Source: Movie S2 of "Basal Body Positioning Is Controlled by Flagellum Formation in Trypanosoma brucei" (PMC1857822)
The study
The authors use inducible RNAi in cultured procyclic (insect-stage) trypanosomes to interfere with different flagellar components, and test whether the new flagellum plays a part in placing its own basal body. A dividing trypanosome keeps its old flagellum while it builds a new one; the tip of the new flagellum is held to the side of the old one by a small structure, the flagella connector.

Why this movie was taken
It shows a live control cell with both an old and a new flagellum, filmed in culture medium, as a reference for flagellar movement in unperturbed cells. The exact control line is not stated. Single panel, transmitted light (looks like phase contrast), no fluorescent marker. No clock, frame interval or scale bar is given; 50 frames, about 20 of them distinct. Nothing in the frames labels which flagellum is which.

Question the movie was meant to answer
Does the new flagellum move in a control biflagellated cell, and if so, in which direction or directions do bends travel along it?

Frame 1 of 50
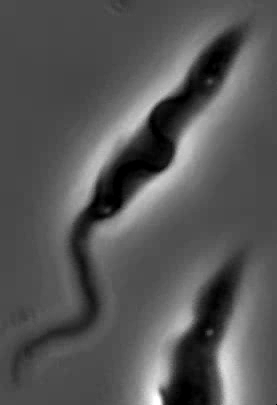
This dividing procyclic trypanosome carries its old flagellum while a new one grows from a second basal body near the posterior end. From other work, dynein-driven sliding of axonemal microtubules bends each flagellum, the paraflagellar rod runs alongside the axoneme, and an attachment zone fastens both to the microtubule-corseted cell body. The usual forward-swimming beat starts at the tip and travels toward the base; base-to-tip bends also occur. The new flagellum's tip is tethered by the flagella connector, so its movement could be its own beat or partly passive, pulled by the old flagellum or the flexing body. The movie asks whether it moves, and which way its bends travel.

Here the broad, pointed end is probably posterior, and the slender, curved extension is the anterior end, tipped by the old flagellum's free part. A thick flagellar profile snakes across the body in alternating bends, and the cell margin bulges with them, as expected if attachment transmits bending to the cortex. The extension is curved too, so flagellar bending spans most of the cell. I cannot yet separate two flagella: this profile may be the old, the new or both superimposed. One frame cannot show bend direction, or even whether these bends are moving.

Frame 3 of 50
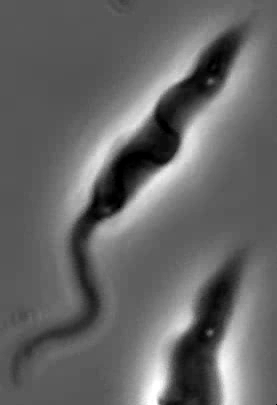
The flagellar bends on the cell body are moving, and over this short interval they shift toward the presumed posterior end. The opposing bends at mid-body, and the bulges they push into the cell margin, move a small distance that way, while the refractile granules near both ends of the body stay almost in place. The flagellum is therefore bending and reshaping the cortex, rather than the whole cell drifting.

If the basal bodies lie posteriorly, this is tip-to-base travel, the usual direction for forward swimming. The anterior extension, which carries the old flagellum, barely changes shape, so no large bend sweeps in from its tip here. That is compatible with locally generated bending, perhaps by the new flagellum, but the old flagellum's attached part could do the same. The posterior stretch of the profile also becomes fainter, probably because the flagellum tilts or rolls against the body edge. Most of the shift comes early, and with the frame interval unknown this direction is provisional.

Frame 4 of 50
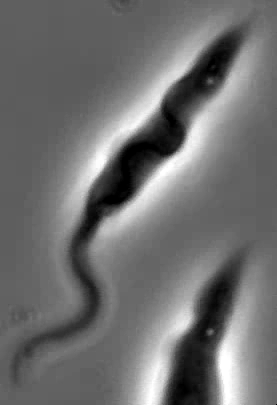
The bends on the cell body keep travelling toward the presumed posterior end, which strengthens the earlier provisional direction. At least three successive bends, including the one at the anterior end of the body, shift that way by a similar small distance and keep their order. The margin bulges move with them while the posterior granule stays put. This fits a propagating wave, probably dynein-driven sliding activated in sequence along the axoneme, with the attached cortex following.

The neck joining body and anterior extension now straightens and tapers, and the anterior granule is no longer distinct, perhaps hidden by the flagellum. Bending therefore reaches the region through which the old flagellum must pass, so the old flagellum is probably involved at least there. Its far tip remains nearly still, so no wave is seen starting from it. I still cannot separate two profiles on the body, so neither active beating nor passive towing of the new flagellum is established.

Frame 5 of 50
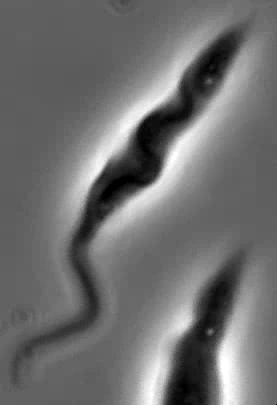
The flagellar wave has most simply run on toward the presumed posterior end, now in a larger step. Four alternating bends on the body match their predecessors if each moved that way by roughly a third to a half of a wavelength, and the margin bulges move with them while the posterior granule stays put. Because the step is that large, an opposite shift of slightly more than half a wavelength is not strictly excluded; the earlier small steps favour posterior travel.

The wave now bends the flagellum beside the posterior granule, probably near the basal bodies, so bending reaches close to the base. Another bend has taken its place at the anterior end of the body, although the far tip of the old flagellum hardly moves. The bend in the free extension sharpens and shifts slightly tipward, if anything. Bends may therefore arise near the neck, by new-flagellum beating or by local activity of the old axoneme; with no second profile resolved, both remain open.

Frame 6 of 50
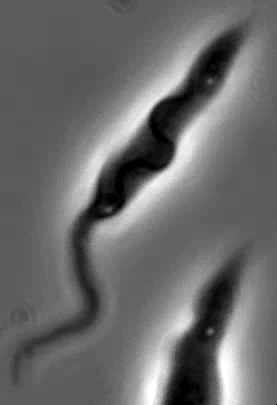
The wave keeps running toward the presumed posterior end. The opposing mid-body bends and their margin bulges advance about a third of a wavelength, while the posterior granule stays put. The bend beside that granule flattens and the margin there smooths, so the wave is probably dying out near the base, although a roll of the flagellum out of focus would look similar.

At the anterior end of the body, a tight new bend hooks around the granule, which is visible again, so it had probably been hidden. The flagellar profile seems to run through this hook into the neck. This favours the old flagellum as a main carrier of the wave, though the dark cell edge could mimic that continuity. The shallow bend just beyond the neck also moves bodyward, while the distal curve and tip barely change. Bends therefore seem to arise in the proximal extension, not at the far tip. No separate new flagellum is resolved, so its own beat remains undemonstrated.

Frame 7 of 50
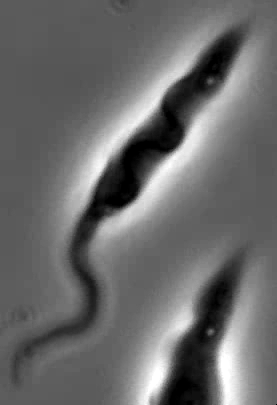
The wave travels on toward the presumed posterior end, and it now looks like a repeating beat. All the bends on the body, including the former hook at the anterior end, advance together by about a quarter of a wavelength, while the posterior granule holds still. The leading bend pushes out a lower margin bulge as it nears that granule, supporting the idea that bending fades near the base.

The neck straightens and tapers and the anterior granule dims again, as in frame 4. With about one wavelength of travel since then, this is probably one completed beat cycle.

The bend just beyond the neck now lies slightly farther from the body, so its earlier bodyward shift was not sustained. It may rock as the neck bends and straightens, which weakens the evidence that bends arise in the proximal extension. The old flagellum's far tip stays still, perhaps because it is stuck to the glass. A separate new flagellum is still not resolved.

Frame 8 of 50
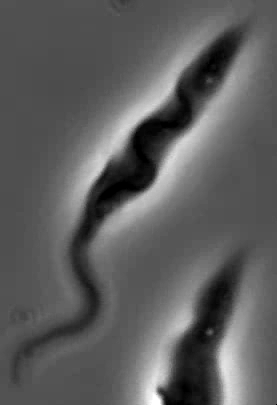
The wave continues into another beat cycle, and the whole train of bends moves together toward the presumed posterior end by roughly a third of a wavelength. The margin bulges go with it while the posterior granule holds its place, so the attached cortex is again following the flagellum.

As the train moves off, the former anterior bend unfolds into a long, dark stretch running obliquely into the neck. This continuity again favours the old flagellum as a carrier there, though a tethered new flagellum lying alongside could look the same.

The leading bend reaches the posterior granule still sharply curved, and the flagellar profile fades just beyond it, probably near where the flagellum leaves its pocket. Bending therefore persists closer to the base than I suggested in frames 6 and 7. The free extension changes only slightly and its tip stays still, so the wave is still not seen arriving from there. No second profile separates out.

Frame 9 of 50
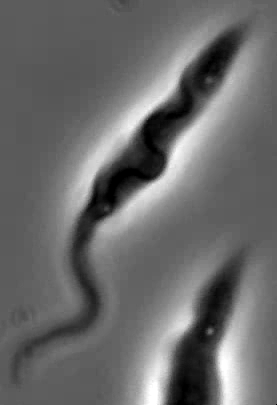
The beat repeats: the bend train moves on toward the presumed posterior end, and a new bend forms at the anterior end of the body. The mid-body bends advance by about a sixth of a wavelength, less than in the last interval, carrying their margin bulge with them. The leading bend beside the stationary posterior granule moves less, so the train compresses slightly, probably because the flagellum is constrained near its base.

At the anterior end, the oblique stretch curls into a hook and the granule reappears, much as in frame 6. With the neck straight in frames 4 and 7, this return fits a regular, self-renewing oscillation.

The thick profile now fades beside that granule, while a separate dark line follows the opposite margin into the neck. This weakens the continuity I saw in frame 8. The profile could be a new flagellum ending at its connector, with the old one alongside, but a dark cell edge or loss of focus would look similar. The free extension stays almost unchanged.

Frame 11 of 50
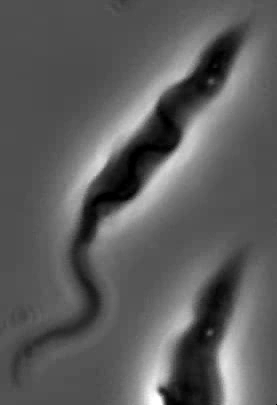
The flagellum reverses its beat: bends on the body now run toward the anterior end, away from the presumed basal bodies. The train first slips about a sixth of a wavelength that way, then most simply continues by about a third, the rear bends moving farther than the leading one. That second step alone would also fit opposite travel of about two-thirds, but the margin supports reversal: the indentation nearest the posterior granule moves steadily anteriorward, while a new bulge develops beside that stationary granule, as if a bend were starting near the base. In T. brucei, an abrupt switch to base-to-tip bending is a known alternative to the usual beat (PMC9536576), so dynein activation has probably switched its starting end.

At the anterior end, the hook unfolds into a dark stretch that enters the neck and ends abruptly there, as the granule disappears. The free extension barely responds, so the wave probably dies at the neck. The abrupt end could be the tip of a new flagellum or the end of the cell body, though an immobilised old tip could stop the wave too.

Direction can switch, so the earlier large posterior steps, notably frame 5, are less secure than I implied.

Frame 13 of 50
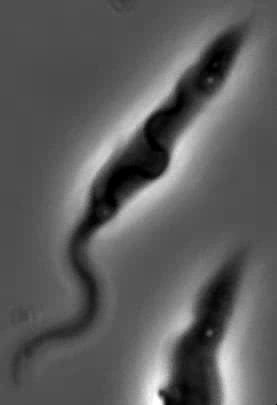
The beat now clearly runs base-to-tip, which confirms the reversal. The bend train moves toward the anterior end in two even steps, each about a fifth of a wavelength, small enough to rule out an opposite shift. The opposing mid-body bends keep their order and carry the margin bulges along, while the posterior granule stays put. As the train leaves, a further bend becomes visible beside that granule. Bends are therefore probably being started near the base, with dynein-driven sliding spreading outward.

At the anterior end of the body, the leading bend arrives, the granule reappears, and the thick profile seems to end beside it. A thinner dark line lies along the opposite margin and runs into the neck, with a paler gap between the two. This strengthens the reading that a new flagellum ends here with the old one alongside, although a dark cell edge is still possible. The free extension shifts only slightly, so the wave still does not visibly continue along the old flagellum.

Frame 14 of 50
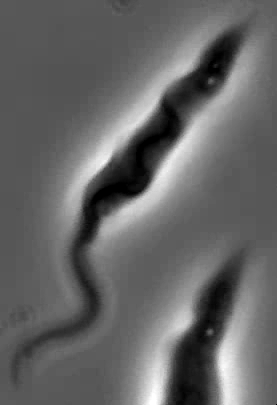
The flagellum keeps beating base-to-tip, now with a larger step. The opposing mid-body bends most simply advance about two-fifths of a wavelength toward the anterior end, carrying the margin bulge with them, while the posterior granule stays put. The further bend that had appeared near that granule moves onto the mid-body behind them, so the bends are probably still being renewed near the base. This step alone does not exclude opposite travel, but the preceding small steps favour anterior.

As the leading bend reaches the anterior shoulder, the thick profile unfolds into the neck and the anterior granule disappears. The apparent ending and separate line I used in frame 13 as evidence for a new flagellum are therefore weaker, because they come and go with the beat. The neck's dark portion now extends farther and steps down to the thinner extension, perhaps at a flagellar tip or simply at the end of the cell body. The bends just beyond shift slightly tipward, so some motion may reach the old flagellum, although its far tip barely moves.

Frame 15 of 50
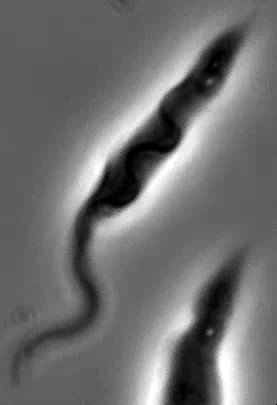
The flagellum keeps beating base-to-tip, but the bend train stretches as it goes. The leading and middle bends advance about a fifth of a wavelength toward the anterior end, while the bends nearer the stationary posterior granule move a tenth or less. A step this small most simply supports the anterior reading of the previous, larger one. The rear bends lag, and no sharp new bend is visible beside the granule, so renewal near the base is not shown here; dynein-driven bending may be slackening there while the front runs on.

At the anterior end of the body, the thick profile curls back into a hook, and a thin dark line again runs along the opposite margin to meet it at the neck. That could be the old flagellum joined by a shorter new one, or a cell edge exposed whenever the profile swings away. The dark step in the neck is not visible now that the neck curves. It stood at the same place in frames 11 and 14, and earlier in frames 4, 5 and 8, always with the neck straight. That favours a real structure, such as the tip of a new flagellum or the end of the cell body, hidden when the neck bends, over a passing bend. The distal extension hardly moves, so the wave still fades around the neck.

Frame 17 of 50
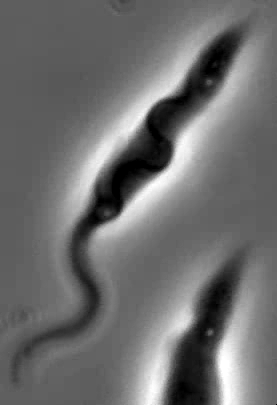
The flagellum keeps beating base-to-tip, and bending now renews visibly near the base. The whole train moves toward the anterior end in two even steps of about a sixth of a wavelength each, too small to be confused with opposite travel. Behind it, a sharper bend and a dark flagellar stretch appear just anterior to the stationary posterior granule, raising a shoulder on the margin. This supplies the renewal I could not show in frame 15 and fits dynein-driven sliding starting near the basal bodies, then spreading outward.

At the anterior end of the body, the hook tightens around the reappearing granule, restoring the arrangement of frame 13, probably one beat cycle later. The thick profile and the opposite dark margin flank the granule and converge at the neck. The proximal extension flexes only slightly and its tip stays still, so a pull from the old flagellum's free part is an unlikely driver. The old flagellum's attached part could still be beating, alone or with the new one.

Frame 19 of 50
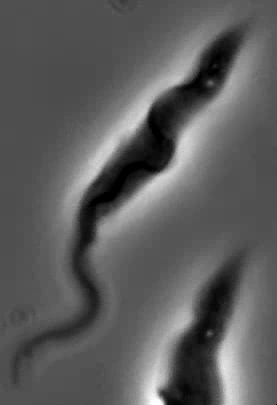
The base-to-tip beat falters and begins to turn back, and the rear of the bend train turns first. The bends nearest the posterior granule shift back toward it while the leading bend still edges anteriorly, by about a tenth of a wavelength or less, and the mid-body bends stand still. The whole train then slips back together by less than a tenth. The bend that seemed to be renewing near the base in frame 17 therefore does not travel on; it broadens, and its margin indentation moves toward the granule. This favours base-started bending failing near the base before the rest of the axoneme gives way, rather than a new wave arriving from the tip. Shifts this small could also be a pause or a roll of the flagellum.

The anterior end changes shape most: the hook opens, the granule disappears, and the thick profile makes a shallow new bend into the neck. With the neck straight, its dark portion again steps down to the thinner extension at the same place as in frames 11 and 14, so a flagellar end or the end of the cell body there is the likelier reading. The old flagellum's free tip stays still, so no wave is seen arriving from it.

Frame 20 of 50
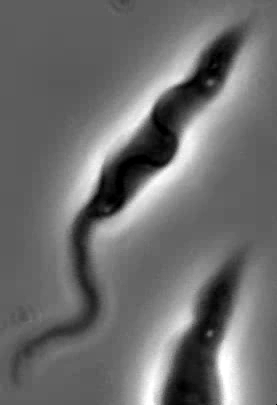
The flagellum stays close to a standstill, its bends slipping slightly toward the presumed base. Rear, middle and leading bends and their margin bulges all shift by about a tenth of a wavelength or less, with only a slight lead at the front, while the posterior granule holds still. This continues the small backward slip into frame 19 without clearly speeding up, so a tip-to-base beat may be starting, but a pause between beating modes fits as well. In T. brucei, pauses are known to interrupt the steady tip-to-base beat before the flagellum changes mode (PMC9536576).

The main change is at the anterior end of the body, where the shallow bend that led into the neck deepens into a hook around the reappearing granule, mainly by gaining amplitude in place. Local dynein-driven sliding there could precede a bodyward wave, though no wave has yet left it. The curve just beyond the neck also moves bodyward, so bending may involve the old flagellum's proximal free part, or that part may be rocked by the hook. Its far tip barely moves. The dark neck step is hidden again as the neck curves, as in frame 15. A thin line again runs opposite the hook, still either a second flagellum or a cell edge.

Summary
Trypanosome flagella bend when dynein slides axonemal microtubules. Attachment along the body passes that bending to the microtubule-corseted cortex, so each bend pushes out a bulge that travels with it. In this dividing control cell, bends on the body first ran toward the presumed posterior end, most simply read as tip-to-base (frames 1–9). The beat then reversed, and bends ran base-to-tip from frame 9 to frame 17. In frames 17–19 it faltered, the bends nearest the base turning back first, and the train then almost stood still until frame 23. From frame 24 tip-to-base bending resumed, clearest in frames 27–29 and 30–33, and bends kept travelling to the end of the movie. Many of these later steps are close to half a wavelength, so their direction cannot be read alone, and a brief reversal around frames 41–44 is possible. The curve just beyond the neck flexed until about frame 24, then settled in a slightly different shape and stayed almost fixed while the body wave ran on. The posterior granule and the old flagellum's far tip barely moved throughout. No real times can be given, because the frame interval is unknown.

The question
The movie answers partly. A flagellum on the body clearly moves, and its bends travel both ways: toward the presumed base in frames 1–9 and after frame 23, and away from it in frames 9–17. Small steps in frames 4, 12–13, 16–17 and 30–33 are the best evidence; frames 5, 11 and many later steps are ambiguous alone. That this is the new flagellum is not shown directly, but it is the likelier reading. The wave-bearing profile covers about half the visible flagellar path, near where the connector stops on the old flagellum (PMC4731218), and a dark step recurs at one place in the neck whenever it straightens (frames 4, 5, 8, 11, 14, 19, 22, 23). The end of the cell body could make the same step. The legend of another control movie from this study says the new flagellum oscillates between two types of waves. Bends continuing beside an almost fixed extension argue strongly against towing by the old flagellum's free part; its attached part could still carry or drive the wave.

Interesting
1. Bends stop at the neck. The wave may belong to a shorter new flagellum, or the old tip may be stuck to the glass; in the study's other control movie the free tip visibly moves, so its stillness here is not a general feature. I am sure of the contrast, unsure of the cause. Test: label the connector or new flagellum, and film at high speed on non-adhesive glass.

2. Tip-to-base bending seems to arise near the neck, without a wave arriving from the far tip, and after frame 24 without visible flexing of the proximal extension. A new flagellum's tip at the connector could start it, or a mid-axoneme site on the old flagellum. Confidence is moderate. Test: trace curvature along each labelled flagellum, and compare cells whose connector is disrupted.

3. The base-to-tip bout is short, and a near-standstill separates it from the next tip-to-base run. Short reverse bouts are known in T. brucei (PMC9536576). Steps toward the base were often about a third of a wavelength (frames 6–8), while most toward the tip were about a fifth or less (frames 12–17, except frame 14), so the reverse beat may be slower, as in Leishmania (PMC11971395). Confidence in the pause is moderate, in the speed difference low, since sampling is coarse. Test: record at hundreds of frames per second, measuring both modes in the same flagellum.

